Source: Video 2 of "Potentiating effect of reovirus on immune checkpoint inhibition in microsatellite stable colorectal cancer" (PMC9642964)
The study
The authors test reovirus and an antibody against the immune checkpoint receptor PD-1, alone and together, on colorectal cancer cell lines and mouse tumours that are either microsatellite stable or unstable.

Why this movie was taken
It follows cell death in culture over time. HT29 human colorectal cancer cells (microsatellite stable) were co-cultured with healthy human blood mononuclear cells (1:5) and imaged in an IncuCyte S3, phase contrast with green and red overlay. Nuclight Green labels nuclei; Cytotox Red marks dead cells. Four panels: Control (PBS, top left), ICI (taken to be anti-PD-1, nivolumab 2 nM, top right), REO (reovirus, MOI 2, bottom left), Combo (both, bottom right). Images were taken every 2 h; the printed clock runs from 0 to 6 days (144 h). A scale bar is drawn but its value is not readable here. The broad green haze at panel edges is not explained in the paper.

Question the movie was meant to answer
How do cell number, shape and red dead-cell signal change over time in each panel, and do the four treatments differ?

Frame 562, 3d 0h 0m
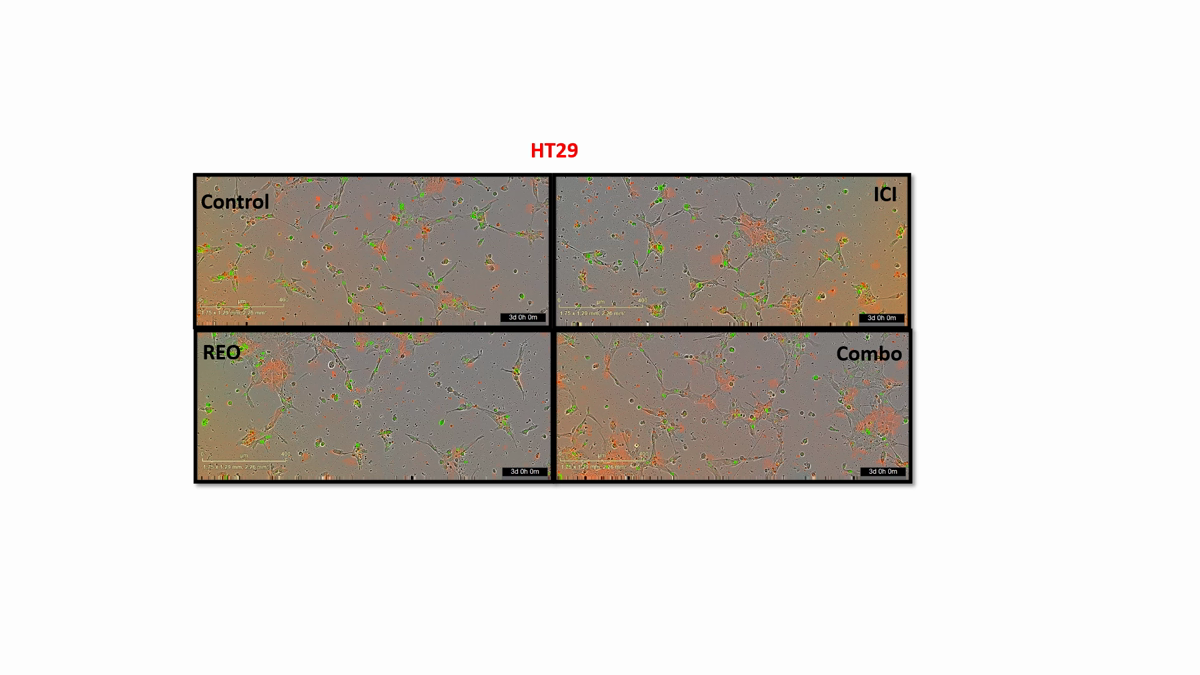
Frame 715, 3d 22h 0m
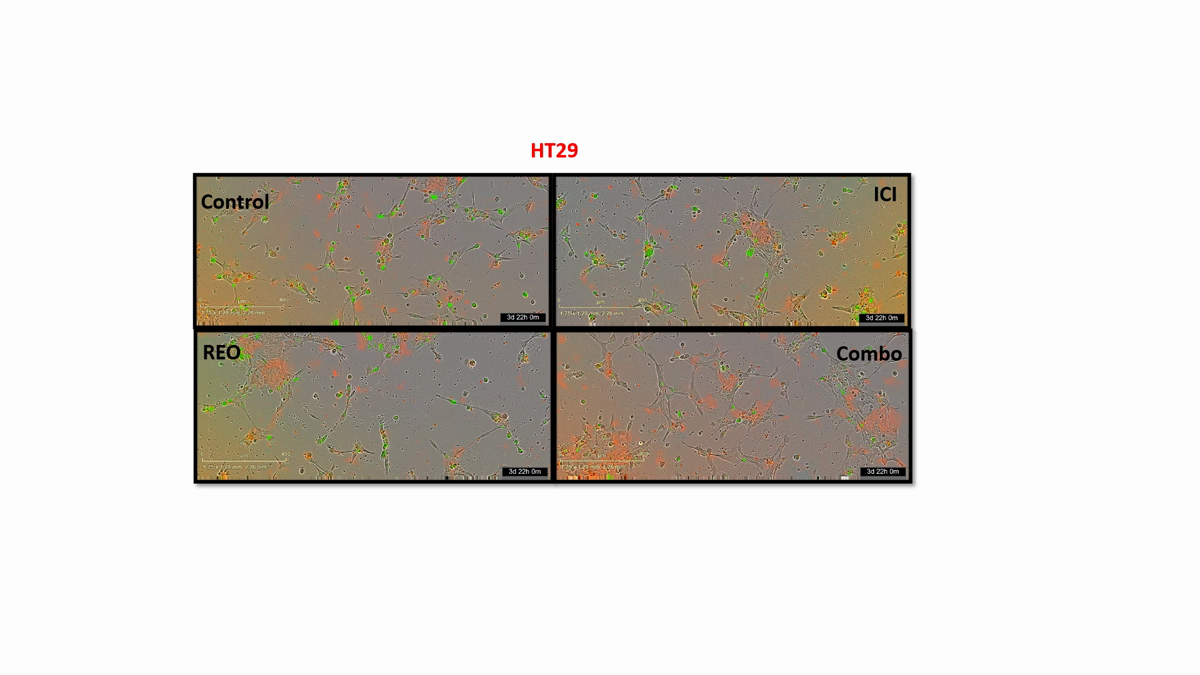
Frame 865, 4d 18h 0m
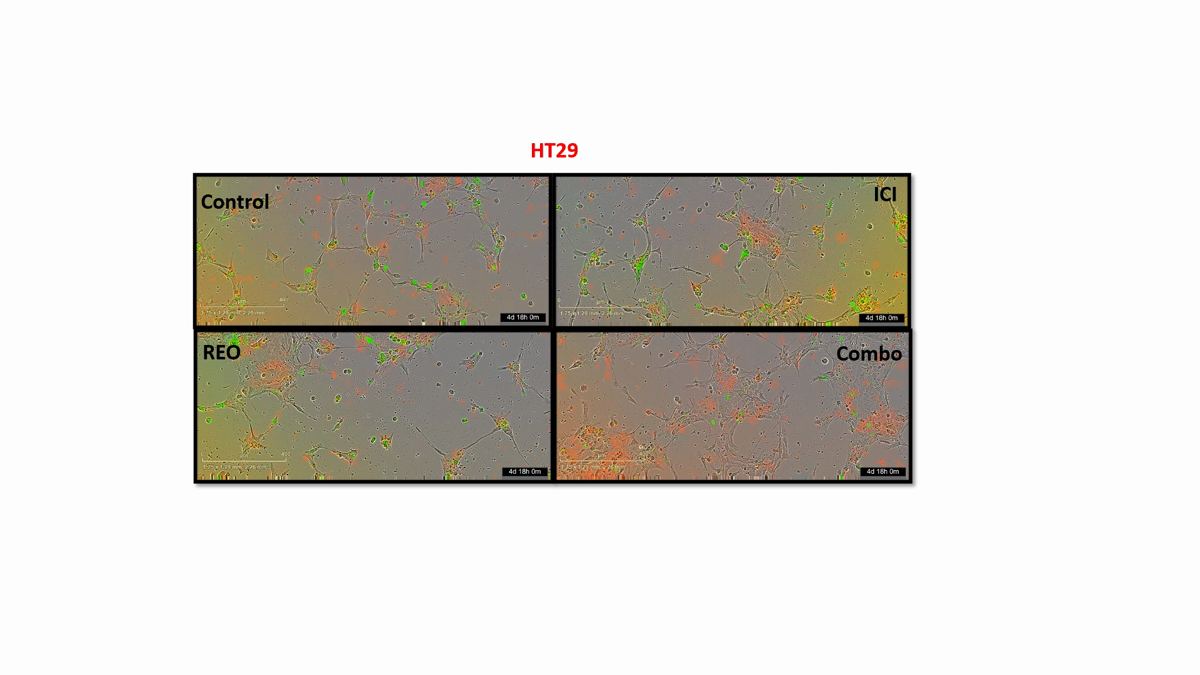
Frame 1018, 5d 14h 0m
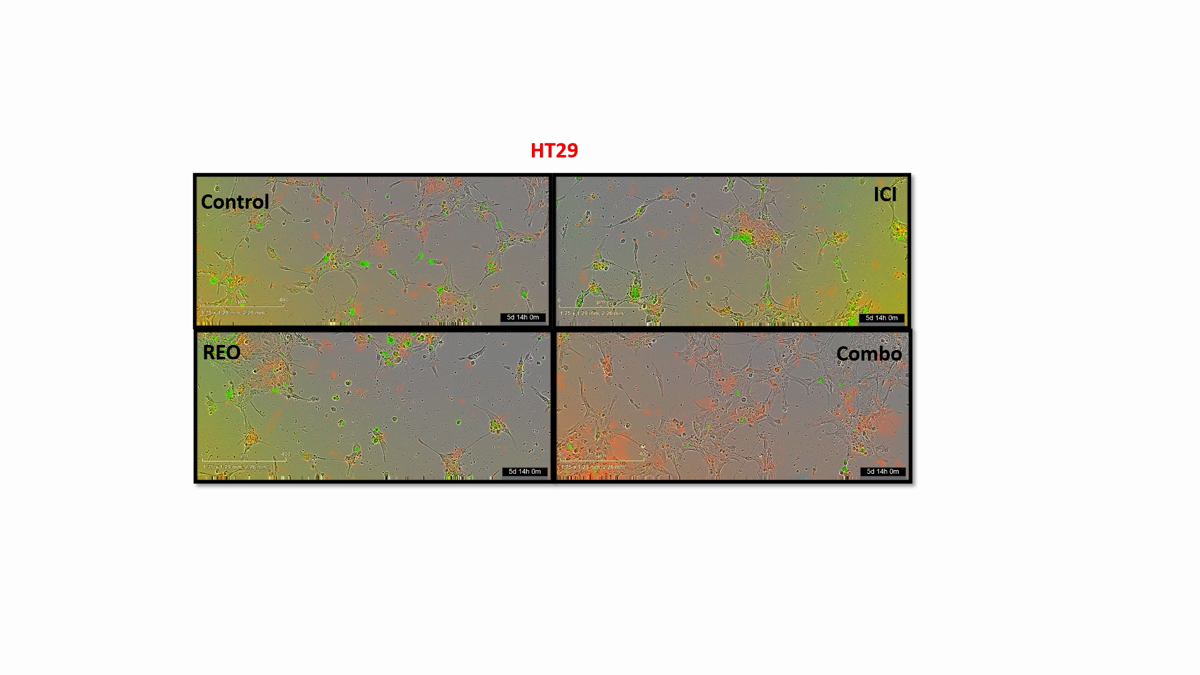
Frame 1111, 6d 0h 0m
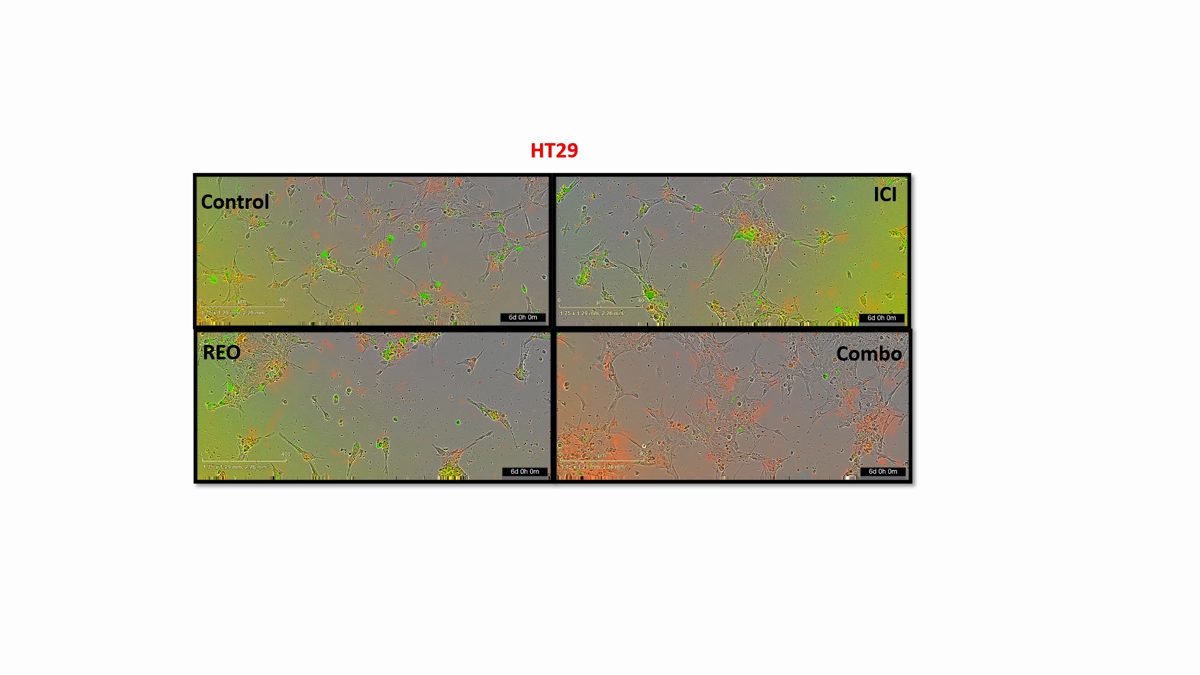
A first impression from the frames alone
Combo alone fails to regain diffuse Nuclight-channel background late, over the same days as its labelled cells fade. Seen: the haze is in the Nuclight channel at the start in every panel, fades by about 16 h, and shifts toward the Cytotox channel after 20-22 h. From about day 3 the Nuclight-channel component returns strongly in ICI and REO and also in Control. Combo keeps a Cytotox-like haze to the end, although it began with one of the strongest Nuclight-channel hazes. Notes 14-17 treat Combo's fall in Nuclight-bearing bodies as biology and did not compare it with this cell-free background. Inference: either Combo's channels are scaled or offset differently, which would exaggerate both its Nuclight loss and its Cytotox area, or the medium really differs in free dye, released label or metabolic fluorescence. The main treatment difference depends on which is true.

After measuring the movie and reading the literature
Combo's green haze never returns; cause probably technical
In the one HT29 movie the cell-free green glow at the well edge comes back late in three of four panels but not in the combination panel, and because display scaling or plate handling could cause this, the fading of green label in that panel cannot safely be read as biology from the movie alone.

The first reader saw that a smooth, cell-free green glow at the well edge returns late everywhere except in the combination panel. That is true. All four HT29 panels start with a similar glow, which falls to 0.24-0.32 of its start by 18 h and nearly to zero by 42-50 h. It then climbs to 0.59, 0.79 and 0.78 in Control, ICI and REO (3 of 3) at 144 h, with its original shape, but only to 0.07 in Combo (1 of 1). Combo's red glow is ordinary, so the difference is in green only.

The cause cannot be settled here. Raw intensities, display limits, replicate wells and cell-free wells are all missing. The reader offered two causes, different scaling or a different medium, and neither is excluded.

Scaling is slightly favoured. The brightest displayed green stays roughly constant while the glow falls and returns, as automatic ranging around a transient label would give, and the label is BacMam, a transient one. At the 18-to-20 h scan Combo's cells and cell-free glow both fall to 0.43, in one step. Biology shared by nuclei and empty medium is hard to imagine; one display multiplier is simple.

But several measurements speak against it. That joint fall is one event in 163 measurable HT29 steps and none in 254 LIM2405 steps. The glow falls without the cells in 10 steps, including LIM2405 Combo and REO at the same 18-to-20 h scan, so handling or medium can move the glow by itself. Glow and cells do not flicker together after 80 h. And gain alone would require Combo's raw labelled cells to be about three times brighter than Control's at 120 h. Handling or a real difference in the medium is therefore a serious rival.

It is not a general effect of the combination: in LIM2405 the Combo panel regains its glow. Nor does the failure strictly coincide with cell fading: at 72-84 h Combo's cells are about as bright as Control's while its glow is already flat.

The paper does not mention the haze, and its figure for this assay plots only pooled fold death. Correcting uneven green background is routine on this type of instrument. The useful point is a caution: green loss in this one Combo panel should not be read as label loss until raw images are shown. Nothing here tests Figure 3B, which comes from software counts.

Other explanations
- Real well-to-well difference in medium or dye from handling (medium change, dye or volume), about 27%. For: haze-only steps (10 in all), including Combo and REO in LIM2405 at 18-to-20 h; haze in HT29 Combo fails before cells fade. Against: Combo's red haze is normal; does not explain the joint cell drop unless a second cause is added.
- Treatment-driven difference in medium fluorescence, about 10%. For: only the combination lacks the return in HT29. Against: LIM2405 Combo regains haze; one well.
- Different black level or manual limits in Combo, about 10%. For: clipping of about 30 units would flatten haze. Against: a weak gradient remains (r about 0.6-0.7).
- Focus or plate reseating at 18-20 h, about 5%. All panels shift 3-5 px but registration is weak (cc <0.1); defocus can dim cells but not a smooth haze.
- Label released by dying cells, about 3%. Against: haze is strongest at 0 h before any cell is labelled, and the panel with most red area (13.5%) has least haze.

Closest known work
Nearest: PMC13763567 (opened at passages), an IncuCyte GFP assay across media that removes non-uniform green background by Top-Hat. Same: uneven green background on this instrument family is known and corrected. Differs: no treatment-specific haze, no per-panel display effect.
PMC1884171 (opened at passages): riboflavin in medium overlaps GFP; yeast cultures. PMC3528736 (opened at passages): medium vitamins affect GFP bleaching; cells, not haze. PMC12095279 (opened at passages): IncuCyte killing assay with transient label and unmixing controls; no haze.
Left as new: only the specific caution that this movie's Combo panel has a different green background history. No new biology.

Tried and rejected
- Jitter test for gain: negative in 4 of 4 panels.
- Step census: supports a joint fall only once (1 of 163; 0 of 254), with 10 haze-only steps. Steps with haze below 3 units were skipped, so most late Combo scans could not be tested.
- Single-cell registration across scans: fails in HT29 (cc <0.2).
- First profile run returned nothing, rerun.
- Video_1 has an abrupt loss of red haze and red area at 46-48 h (red area in ICI 15.7 to 2.5%, Combo 15.0 to 3.3%), with cell texture also changing; handling or display, not determined.
- Literature searches: no report of this effect in titles and openings returned.

